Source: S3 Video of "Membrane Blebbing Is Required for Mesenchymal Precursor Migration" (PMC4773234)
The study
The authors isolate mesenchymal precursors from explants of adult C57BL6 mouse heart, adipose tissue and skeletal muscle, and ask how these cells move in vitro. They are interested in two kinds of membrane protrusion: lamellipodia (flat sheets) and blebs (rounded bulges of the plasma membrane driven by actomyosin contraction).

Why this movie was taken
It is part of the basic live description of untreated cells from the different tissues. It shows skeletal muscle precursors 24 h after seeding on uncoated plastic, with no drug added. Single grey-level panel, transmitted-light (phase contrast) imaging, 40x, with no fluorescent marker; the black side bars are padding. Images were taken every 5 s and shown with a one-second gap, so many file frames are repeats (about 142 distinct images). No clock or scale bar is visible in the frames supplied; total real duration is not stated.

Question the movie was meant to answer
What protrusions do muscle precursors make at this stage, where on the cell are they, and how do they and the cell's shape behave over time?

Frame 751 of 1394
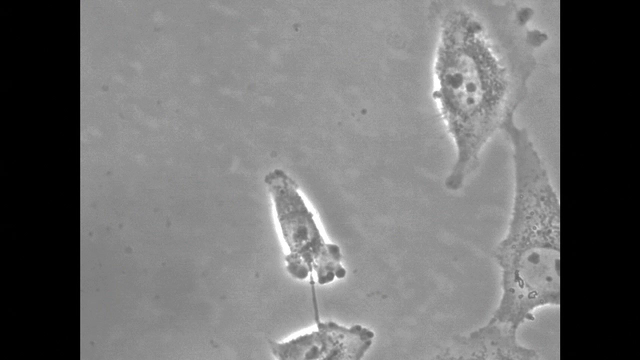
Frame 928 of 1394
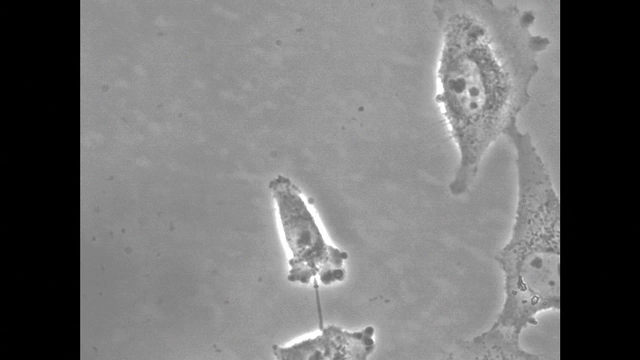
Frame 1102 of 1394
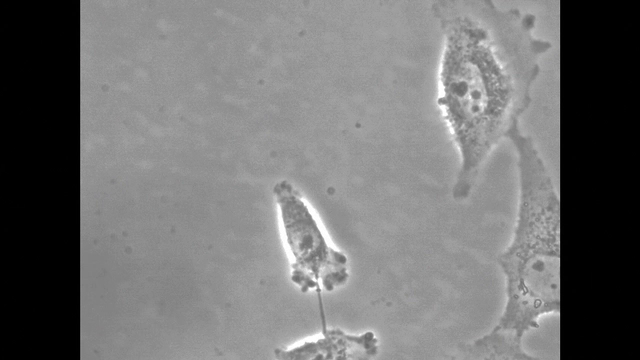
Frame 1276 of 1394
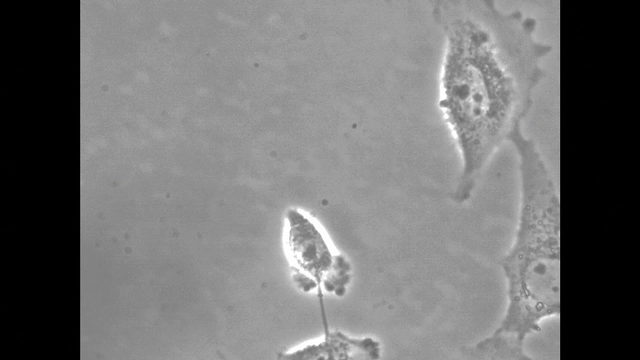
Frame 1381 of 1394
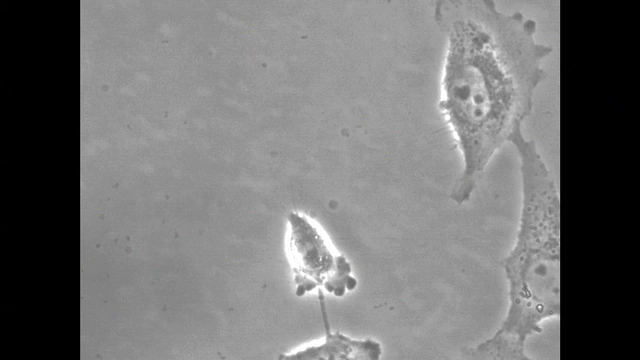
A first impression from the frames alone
The blebbing end is the firmer anchor and the less blebby end is the one that lets go. Seen: when the body shortens, the narrow pole travels far, while the two blebbing lobes keep their place and a bright halo line opens between the thick body and one lobe. Blebbing continues throughout. Established: blebs are often associated with weak adhesion. Inference: the lobes are probably thin, substrate-held platforms whose rims bleb, so blebbing and firm anchorage coexist at one pole. That would make the broad end a candidate front and the narrow end a tail, before any migration is visible.

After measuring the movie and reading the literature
Blebbing end holds while the narrow end snaps back
In one small muscle-derived cell the narrow, less bubbly end abruptly pulled in while two bubbling lobes stayed put; this looks like an ordinary cell with a bubbling front releasing its tail, but adhesion was never measured.

The tests this claim most needs cannot be run here: there is no adhesion image, no force measurement and no later track of this cell. What can be said is which end let go.

The event is real, once in one cell. The muscle precursor has two blebbing lobes at a broad end, with a strand to a neighbour between them, and a narrow opposite pole. After drift correction the narrow tip creeps about 10 px in 225 s, jumps about 15 px in one image interval, and ends 41 px from its start. Around the release the strand bead does not move, lobe templates move 0-2 px, and the nucleus shifts 7 px toward the lobes. The pole gains a halo and a bright line opens between body and left lobe. A refocus at about frame 1327 comes later. The movie has 56 distinct images, not 142.

The pole is less active than the lobes for most of the movie: 1.5-1.8 against 2.7-4.2, background about 1.0. Against this, it carries small beads, the ordering blurs just before release, and lobe bleb area dips at release before partly recovering.

The plain reading is a contractile cell losing its narrow attachment and recoiling toward a thin, held, bleb-rimmed front. Two other movies agree. In S6, two muscle cells sharing a neck lose that smooth neck within one 5-min step while bleb-edged margins hold. In S4 an adipose cell drops its narrow smooth pole. That makes 4 of 4 scored cells, but only 3 independent events, chosen by eye; three other movies showed no release. The S6 strand side is the side that released, so a strand is not a general anchor, though it may help here. Against the reading, the failing side was always the narrow one, so geometry alone fits equally well, and the S4 pole shows blebs once retracted. S1 Fig shows cells blebbing at both ends.

The source paper already says this cell 'migrated and retracted' while blebs 'persisted in the leading edge', and describes lamellipodia with blebs at fronts. A review already covers mixed protrusions and bleb fronts with traction. What remains new is a small measurement: which end moved, how far and how fast. The firmer-anchor claim is a plausible, untested hypothesis. Adhesion imaging under the lobes, in cells matched for width, would decide it.

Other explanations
1. Geometry alone (about 15%; overlaps with the best explanation): a broad base spreads load and a narrow tip concentrates it, with no role for blebs. For: 4 of 4 scored cells failed at the narrow or neck side. Against: nothing here; untested.
2. The strand to the neighbour anchors the broad end (about 15% as main cause). For: it inserts between the lobes and its bead moves 0 px. Against: the lobes keep their own positions, and in 2 of 2 scored S6 cells the strand side is the one that releases. Cannot be removed for this cell.
3. General rounding or detachment, such as entry to division, or light stress (about 5%). For: the body becomes brighter and thicker. Against: the lobes stay flat and no other cell in the field rounds up.
4. Drift, focus or splicing artefact (under 1%): drift corrected, refocus later, strand bead and lobes serve as internal controls.

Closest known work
Nearest: PMC4773234 (source, opened): same cell and event, blebs at the leading edge, retraction noted. Left as new: the end-by-end displacement measurement, the step timing, and the hypothesis that the blebbing end is the firmer anchor.
PMC3989058 (review, passages opened): blebs and lamellipodia can coexist; a bleb front could move a cell on 2D if adhesion gives traction; Walker cells bleb on low-adhesion and make lamellipodia on high-adhesion patterns. Same concept of an anchored bleb front; no tail-release test in the passages read.
PMC8523994 (passages opened): myoblast blebbing supports migration; blebs linked to cells lacking mature focal adhesions. No pole-by-pole release in the passages read.
PMC7463699 and PMC5863766 (search openings only): front-rear polarity and rear-driven motility; not opened.

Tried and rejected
Stage drift, refocus and repeated frames as causes: rejected. The 142-image count: rejected, 56 found. Dark-area bleb count as main measure: set aside because region sizes differ and focus changes. Not scored: S4 upper and lower-left, S6 lower-left kymographs (line missed the edge or change gradual). S6 lower-right: strand-side wall moves in gradually while the outer tip holds; consistent but not counted as abrupt. Tests not run: blinded survey of all cells, bleb activity in S4 and S6, width-matched comparison (call budget spent); adhesion and force cannot be obtained from these movies.

